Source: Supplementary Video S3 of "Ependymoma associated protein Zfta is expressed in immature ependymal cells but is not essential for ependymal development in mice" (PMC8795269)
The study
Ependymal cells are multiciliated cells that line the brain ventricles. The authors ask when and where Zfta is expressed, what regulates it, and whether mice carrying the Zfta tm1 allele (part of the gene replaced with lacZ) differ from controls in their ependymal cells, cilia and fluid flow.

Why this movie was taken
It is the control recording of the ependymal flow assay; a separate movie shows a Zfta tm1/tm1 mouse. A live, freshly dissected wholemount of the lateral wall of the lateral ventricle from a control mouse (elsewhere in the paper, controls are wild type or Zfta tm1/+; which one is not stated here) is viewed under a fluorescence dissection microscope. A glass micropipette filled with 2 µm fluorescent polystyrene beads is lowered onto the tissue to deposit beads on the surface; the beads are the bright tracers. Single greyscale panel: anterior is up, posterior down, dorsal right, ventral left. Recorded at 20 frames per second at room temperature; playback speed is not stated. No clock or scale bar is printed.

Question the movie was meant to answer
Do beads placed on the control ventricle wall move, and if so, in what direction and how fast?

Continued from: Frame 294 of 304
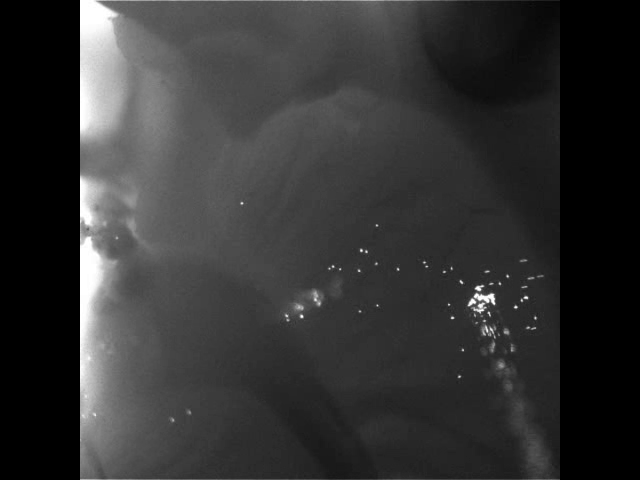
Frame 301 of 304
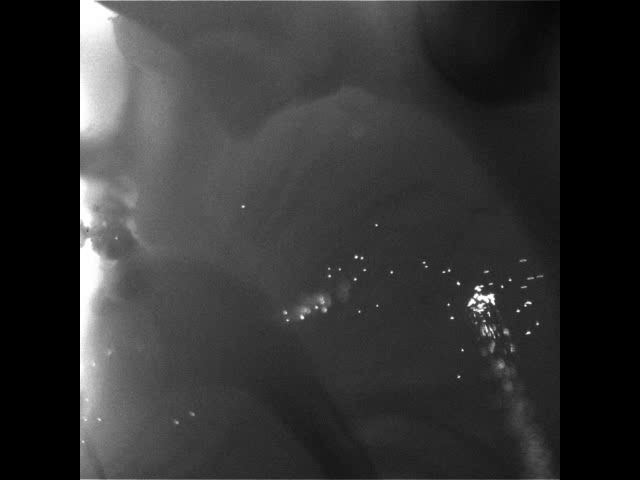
The control ependyma still moves beads toward the fold, but the bath wobble now dominates the slower fluid. In 7 frames (0.35 s at the recorded rate), free beads beyond the fold step dorsally, jump ventrally, then shift dorsally again and posteriorly, while adhered beads stay fixed. The blurred patches and softened beads end posterior-dorsal by about 1.5% of the field's width, mostly in the last step, undoing their preceding anterior jump. Neither jump therefore measures return flow. The isolated anterior bead shares the net shift, so vibration or pipette disturbance fits better than ciliary change.

Descending beads still cover about 2 to 3%, and those over the bend somewhat less, but the wobble helps posterior travel and opposes ventral travel, so this gap says little about cilia. One bead passes an adhered bead and continues.

At the fold, the outer bead softens and ends slightly anterior, against the shared shift. That favours delayed lift-off into local anterior flow, while its partner makes little net progress.

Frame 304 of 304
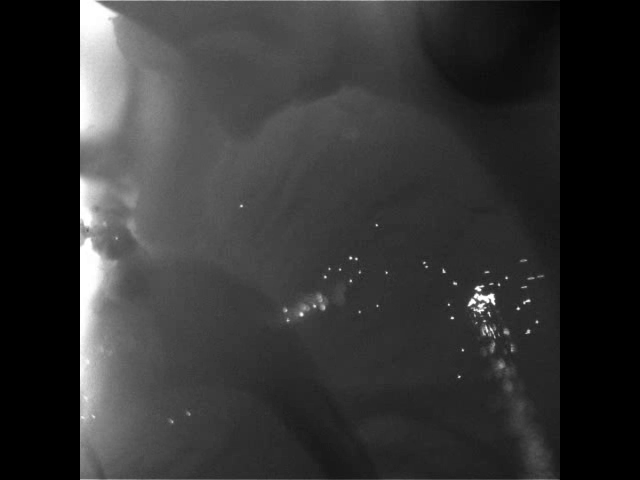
The control ependyma finishes the recording still carrying beads away from the pipette, with the bath wobble now swinging back. In 3 frames (0.15 s at the recorded rate), beads over the bend, the anterior-lane doublet and descending beads each move about 1% of the field's width, mostly ventrally. Blurred patches and softened beads shift slightly ventrally or anteriorly, partly undoing their last jump. The slow beads beyond the fold also move almost 1% ventrally, far above their usual creep, while adhered beads stay put. This again fits a bath disturbance, not faster cilia.

Across the recording, the control wall transports beads ventrally and then along a curve to the fold, at about 4% of the field's width per second near the pipette and 6 to 8% on the posterior descending lanes. Coordinated ciliary beating is the likeliest motor, though unseen. Slow return flow at the fold was best supported during the calm middle of the recording, but its height remains an inference, and a physical speed needs a scale.

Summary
Multiciliated ependymal cells move cerebrospinal fluid by beating oriented ciliary tufts. The cilia are not resolved here, so beads report net flow near the wall. Times assume the recorded 20 frames per second.

Throughout, most free beads left the pipette ventrally, then curved posteriorly toward a fold while adhered beads stayed put. They generally sped up from the pipette to the descending limb, which favours propulsion along the wall over ejection. At the fold they turned ventrally, often slightly anteriorly, and slowed. Many blurred from about 3 s onward while the fixed bead beside them stayed sharp, so they probably rose off the wall. By 13 s their haze had grown while sharp beads still passed it. Just dorsal to the pipette, a few beads circled slowly in a small eddy.

An isolated anterior bead travelled ventrally, then bent posteriorly and slowed unevenly. A shared rocking of free beads, probably from vibration or pipette movement, was present in the first 3 s, faded, and returned more strongly from about 12.4 s. In the calm middle, blurred beads still drifted slowly anteriorly and dorsally at the fold, so slow return flow is well supported there, though its height is unmeasured.

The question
The movie answers movement and direction clearly, and speed only partly. Beads on the control wall move ventrally away from the pipette, then ventral-posteriorly to the fold, where they turn and slow. This fits the ventro-posterior leg described for mouse lateral ventricles (PMC11870595). Frames 79 to 239 show it best, because the shared rocking is weakest then. The isolated bead's displacement between frames 1, 97 and 193 gives an independent example away from the pipette.

Main-stream speed was about 4% of the imaged field's width per second near the pipette, 5% over the bend, and 6 to 8% on the posterior descending lanes. Without a scale, this cannot become a physical speed. Ciliary drive is the likeliest cause, but this movie lacks a stopped-cilia control, and alone it cannot show any genotype effect. In the companion Zfta tm1/tm1 recording, beads also run ventrally, turn posteriorly, and slow and blur near the end of their path; one recording each at unstated magnification does not allow a speed comparison.

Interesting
First, beads slow and defocus repeatedly beside the fold, sometimes before reaching the fixed bead. The fold may lift wall flow into a recirculating layer that holds particles locally, or ciliary domains with different beat directions may meet there. I am fairly confident of lift-off and of a slow anterior-dorsal drift, seen while the rocking was minimal, but not of the cause. Fast volumetric bead tracking, with the tissue flattened or reoriented, would test this.

Second, neighbouring lanes differ in speed, and the anterior lane stalls while posterior lanes continue. This could reflect local beat strength, cilia alignment or back-pressure. The difference is already clear while the rocking is weak; the cause is uncertain. A brief anterior step of the stalled beads near 13 s was mostly shared bath movement. High-speed cilia imaging followed by basal body staining in the same tissue, mapped onto bead tracks, could separate these causes.

Third, beads beyond the fold creep ventrally only about 3 to 3.5% of the field's width over the whole movie, and roughly thirty times slower than the main stream during the calm middle. The region may have sparse or weak cilia, or its beads, which are out of focus, may sit above the driven layer. Confidence in the cause is low; depth-resolved tracking and cilia staining would distinguish these.

